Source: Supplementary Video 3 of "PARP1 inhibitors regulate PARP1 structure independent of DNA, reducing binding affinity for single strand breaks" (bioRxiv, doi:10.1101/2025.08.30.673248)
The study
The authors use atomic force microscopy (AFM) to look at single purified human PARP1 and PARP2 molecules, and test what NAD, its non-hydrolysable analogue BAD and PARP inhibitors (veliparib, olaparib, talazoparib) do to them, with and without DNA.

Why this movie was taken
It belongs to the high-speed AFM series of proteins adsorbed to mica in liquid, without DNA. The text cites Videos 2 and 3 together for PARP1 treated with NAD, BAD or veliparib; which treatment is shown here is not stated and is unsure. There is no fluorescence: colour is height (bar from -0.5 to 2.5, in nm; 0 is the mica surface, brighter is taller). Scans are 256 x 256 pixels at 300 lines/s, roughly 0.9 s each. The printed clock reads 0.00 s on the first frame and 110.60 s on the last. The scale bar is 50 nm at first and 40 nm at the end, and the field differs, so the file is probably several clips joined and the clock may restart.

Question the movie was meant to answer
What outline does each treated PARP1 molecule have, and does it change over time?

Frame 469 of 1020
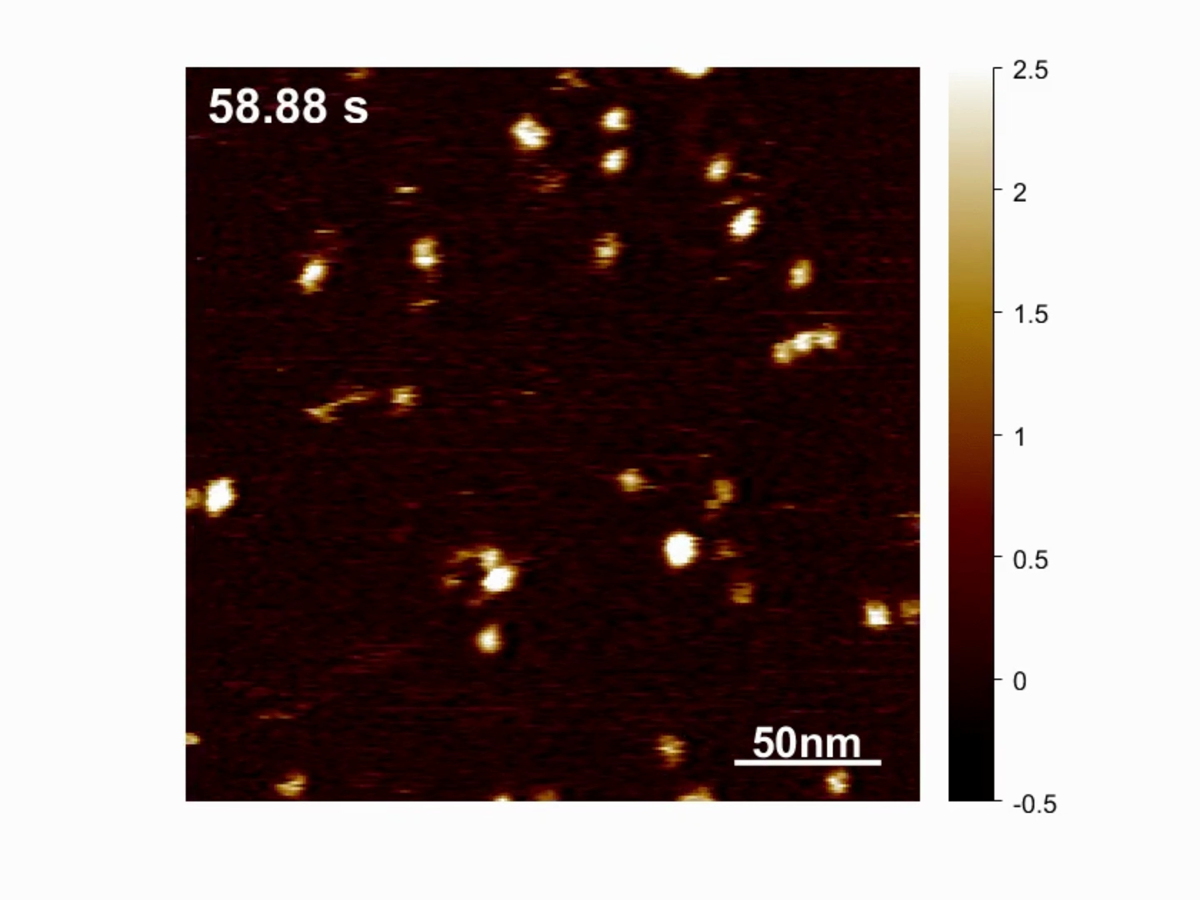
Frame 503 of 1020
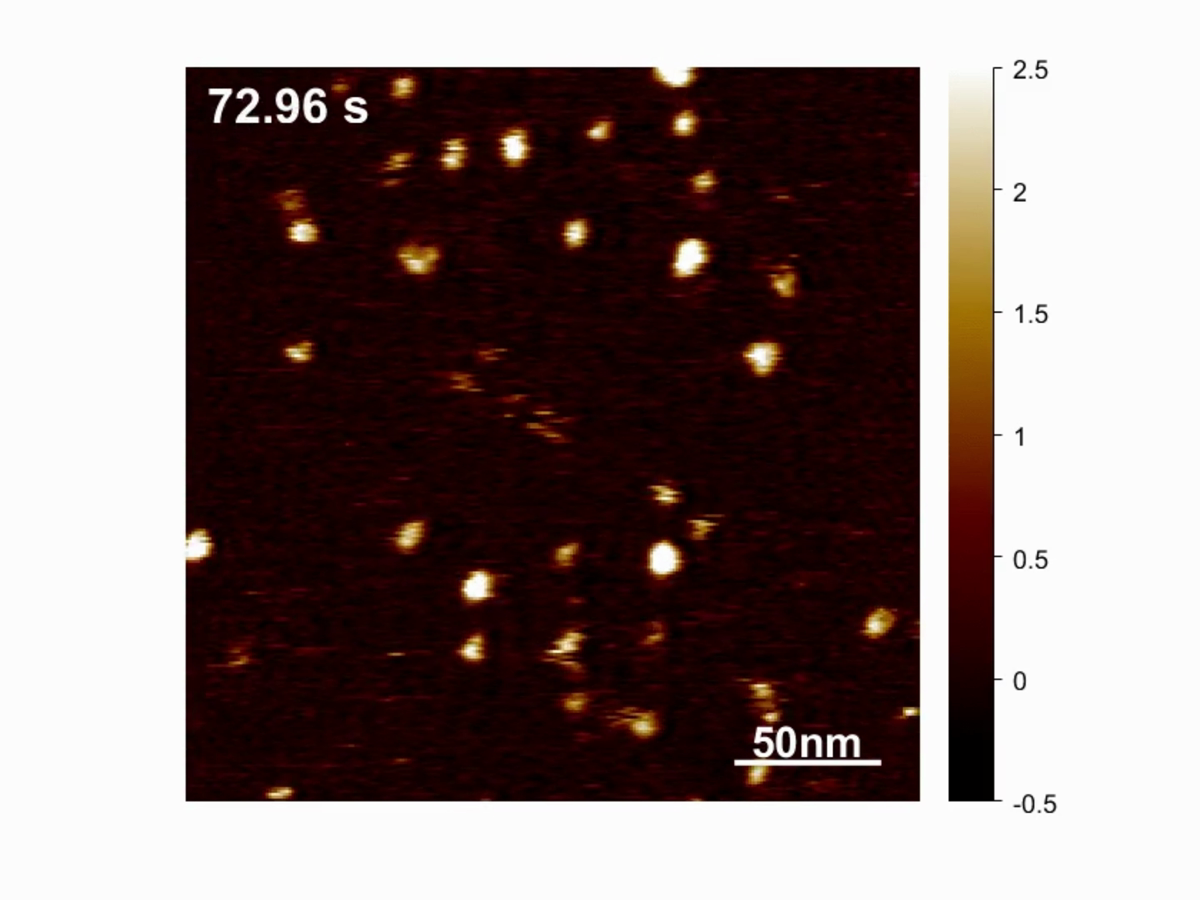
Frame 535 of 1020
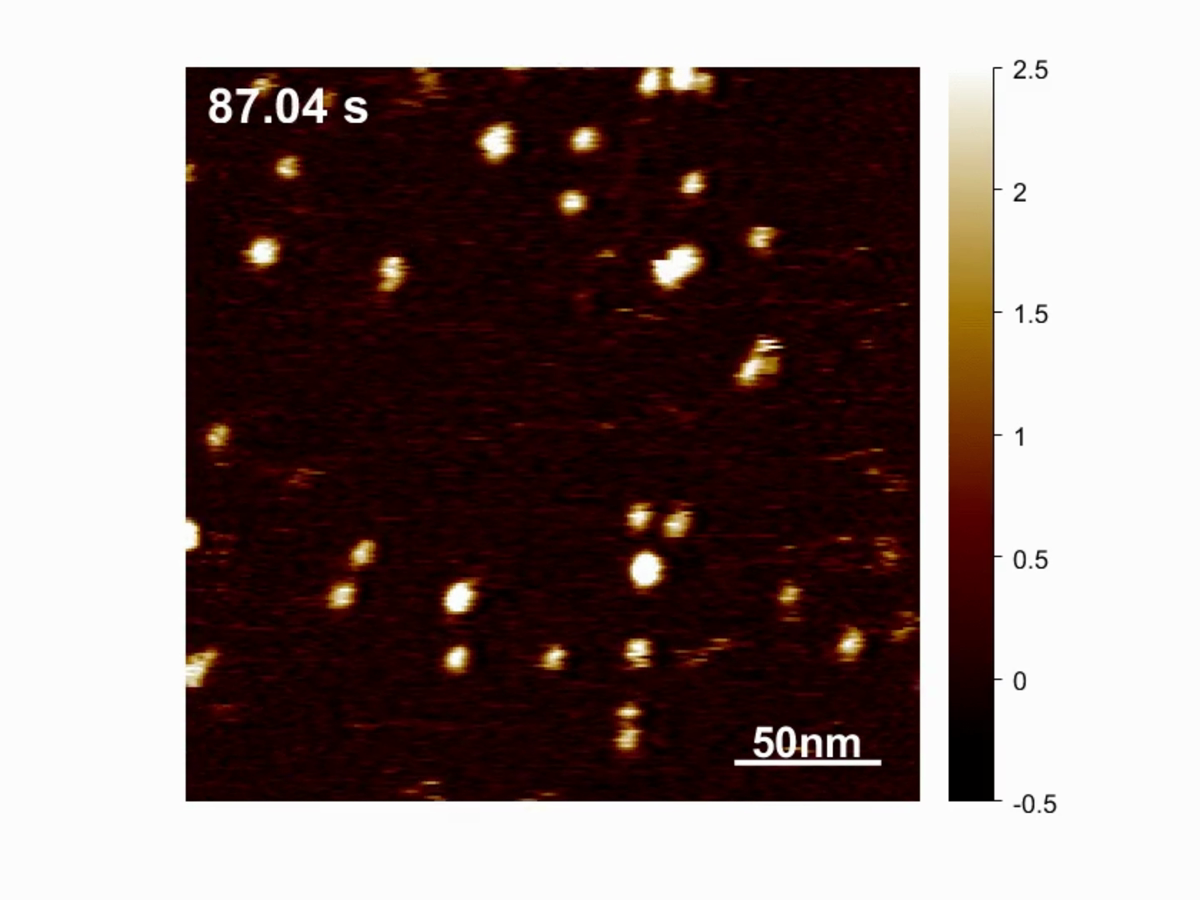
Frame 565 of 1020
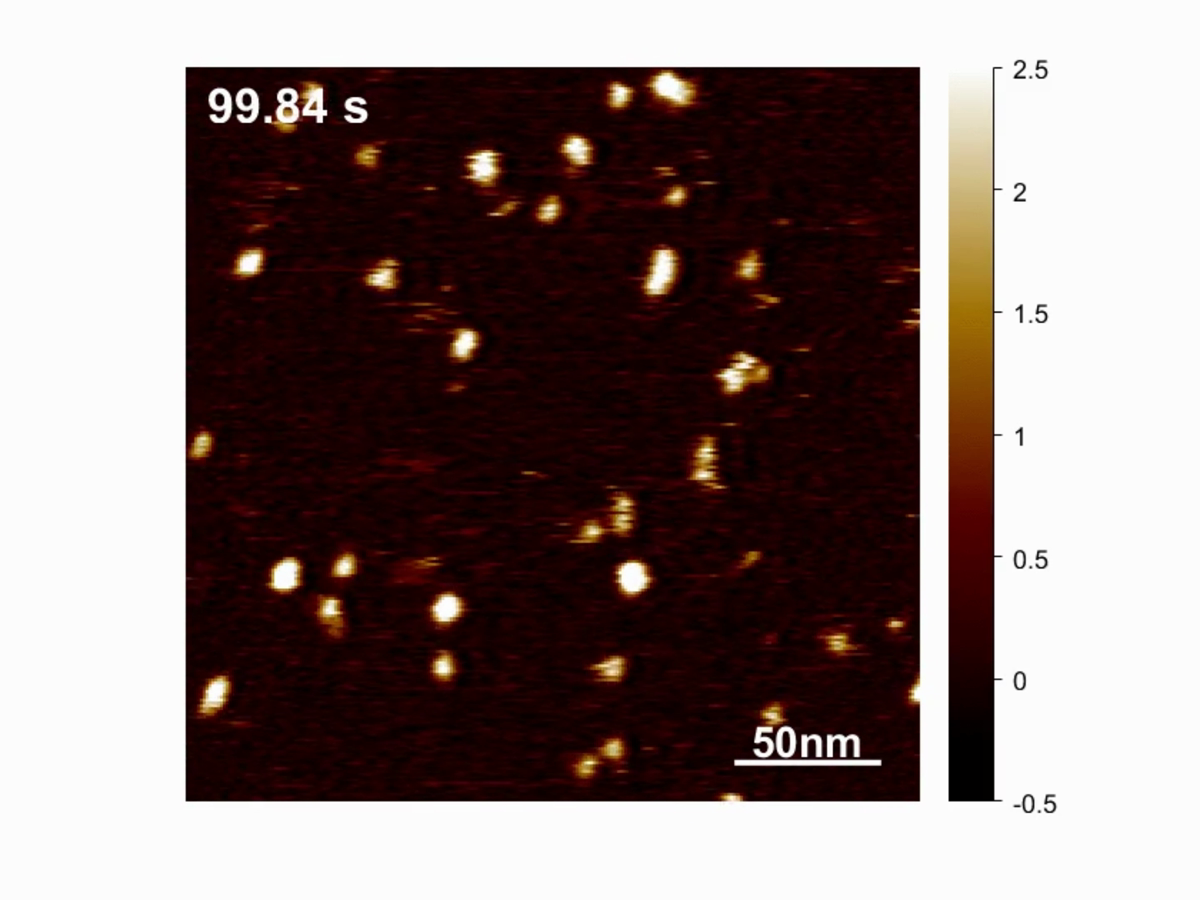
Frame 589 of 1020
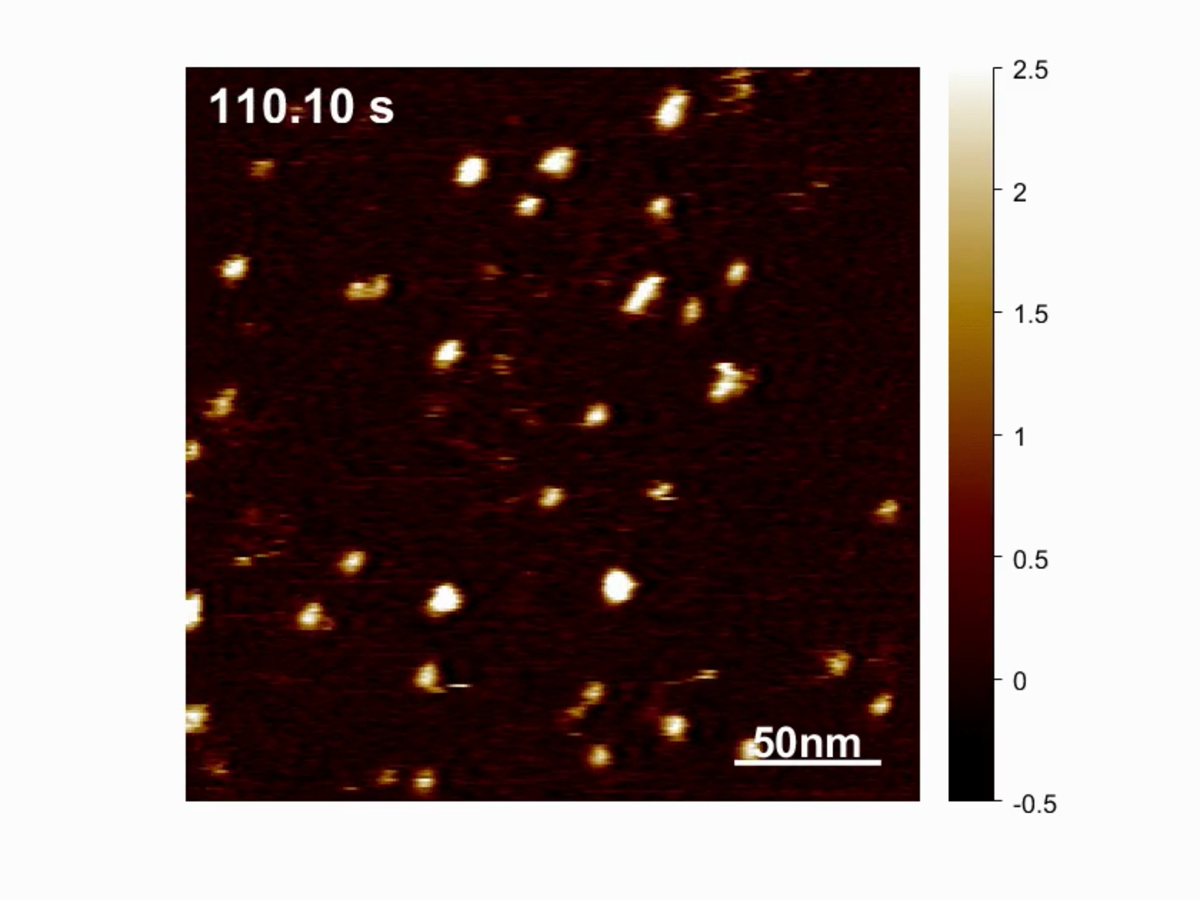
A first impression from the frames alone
One molecule first seen as a three-lobed chain changes outline for about 70 s without settling. Seen: a three-lobed chain about 22 nm long lies nearly along the fast scan axis at about 59 s. It becomes streaky at 66 s, compact at 73 s, elongated at 87 s, two-lobed or irregular at 92-117 s, nearly round at 125-127 s and two-lobed again at 128 s. Inference: features strung along the fast axis are recorded in only a few scan lines, so sliding during the scan is a weaker explanation here than for shapes stretched along the slow axis. Established: PARP1 is a chain of domains joined by flexible linkers. This may be the best-sampled candidate for a veliparib-treated PARP1 that moves between strung-out and packed forms. It began beside a compact body with a small particle 20 nm away, so a loose pair of proteins is not excluded.

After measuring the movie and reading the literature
A lumpy DNA-repair protein keeps changing its outline
One particle in a sample of the drug-treated DNA-repair enzyme PARP1 was imaged in a single scan as a three-bead chain and then for about 70 seconds as a lumpy blob whose outline varied from scan to scan, but the movie cannot tell one flexible molecule from a few small proteins loosely stuck together.

The test that would decide the question, unclipped volume in trace and retrace, cannot be run on this file. The chain is 1 scan of 1 particle, and whether it is one molecule remains untested.

PARP1 is a string of folded domains joined by flexible linkers; free in solution they are described as largely non-interacting beads. Does one particle in the veliparib clip show this string opening and packing?

The chain is real. At 58.9 s three lobes lie in a row 25 nm long, and single scan lines cross more than one lobe, so a sliding blob does not explain it. In the preceding scan a compact, saturated body lay about 11 nm away with small particles beside it; in the chain scan these are gone. In the next scan the body has shrunk from about 300 to 180-200 nm3 and a 61 nm3 piece sits about 20 nm away; one scan later the body is back to about 270-295 and the piece is absent. Each lobe, 84-137 nm3, is about the size of a typical separate particle here (median 123). Small proteins joining and leaving fit this as well as domains swinging on linkers.

From about 62 s the object is a steadier body, median 241 nm3, within the paper's veliparib PARP1 volumes (different AFM mode). It is lumpier than four similar-sized neighbours: circularity 0.80 against 0.85-0.96, and two or more lobes in 15 of 50 scans against 2-7 of about 54, though it was picked for looking irregular. Whether it fluctuates more is undecided: after excluding merged scans its circularity variance is 0.0084 against 0.009-0.015, but without exclusions it is 0.018 against 0.010-0.020 and its volume scatter is the highest of five. Scan-to-scan correlation is weak (0.19) and line jitter is the highest of six, so the named sequence of forms is best read as scatter around an irregular shape. Volume scatter falls fourfold with time and 13 of the last 16 scans are single-lobed. Long outlines at 101-107 s are contact with a neighbour.

The paper already states that untreated PARP1 swaps between single-lobed, two-lobed and extended forms, and plots raised circularity variance with veliparib (Fig. 2). Lobed or extended PARP1 also appears, by eye, in 2 of 4 other movies; PARP2 stays mostly round.

Seen: a one-scan chain and an irregular outline. Inferred: one molecule and domain motion. Not supported: resolved switching between states. An ordinary example of reported flexibility, with a possible loose cluster at its start.

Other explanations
1) A loose cluster of two or three small proteins or fragments, at least during 57-62 s (about 38%). For: each of the 3 chain lobes (84-137 nm3) is about the size of a typical separate particle in the clip (median 123 nm3) and of the stable small neighbour (104 nm3); small particles seen at 467 are absent at 469; body volume drops by about one lobe at 473 while a 61 nm3 piece stands beside it, then rises at 475. This resembles the whole-particle steps the first reader said would refute a single molecule. Against: clipping hides the true volume of the compact body, single-scan volumes are noisy (the body also falls to about 156-183 nm3 at 485 and 493), and a PARP1 domain on a linker could look the same.
2) Mostly scan artefact: tip pushing or line jitter (about 12%). For: streaks at 64-71 s and 83 s and the highest line jitter of six. Against: neighbours in the same scans stay compact, and the chain's lobes share scan lines.
3) Sliding of one compact blob during the chain scan: disfavoured, because single lines cross more than one lobe.
4) Neighbour contact mistaken for shape change: true for frames 569 and 577-583 only.

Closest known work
Nearest, opened: the source preprint 10.1101/2025.08.30.673248 (same proteins, same movie): swapping of one-lobed, two-lobed and extended forms stated for untreated PARP1, statistics only for veliparib. Left as new: one unexplained three-lobed scan of one veliparib-treated particle. Also opened: PMC9630430, smFRET of PARP-1 at nicks; says free PARP-1's six domains are largely non-interacting, 'beads-on-a-string'; same architecture, but no AFM. Not opened: PMC4678113, multi-domain folding of PARP-1 at single-strand breaks; PMC5829251, BAD alters PARP-1 dynamics at distant DNA-binding surfaces; PMC8357241, PARP1 condensing DNA. Searches returned no other HS-AFM movie of DNA-free PARP1; the search covers only titles and abstracts in PMC.

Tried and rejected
Volume test with clipped height: cannot settle one molecule versus cluster at 467-475. Lasting-state test (lag-1 autocorrelation): none resolved. Excess fluctuation versus neighbours: undecided; absent after excluding merged scans from the target only (an uneven comparison), near the top of the five without exclusions. Merge check: removed the long outlines at 569 and 577-583. Cross-movie lobe fraction and circularity averages: dropped, since pixel size differs and the clock and scale-bar text are tracked. Checks timed out and a check failed on import; replaced by checks. Trace and retrace are not in the file.

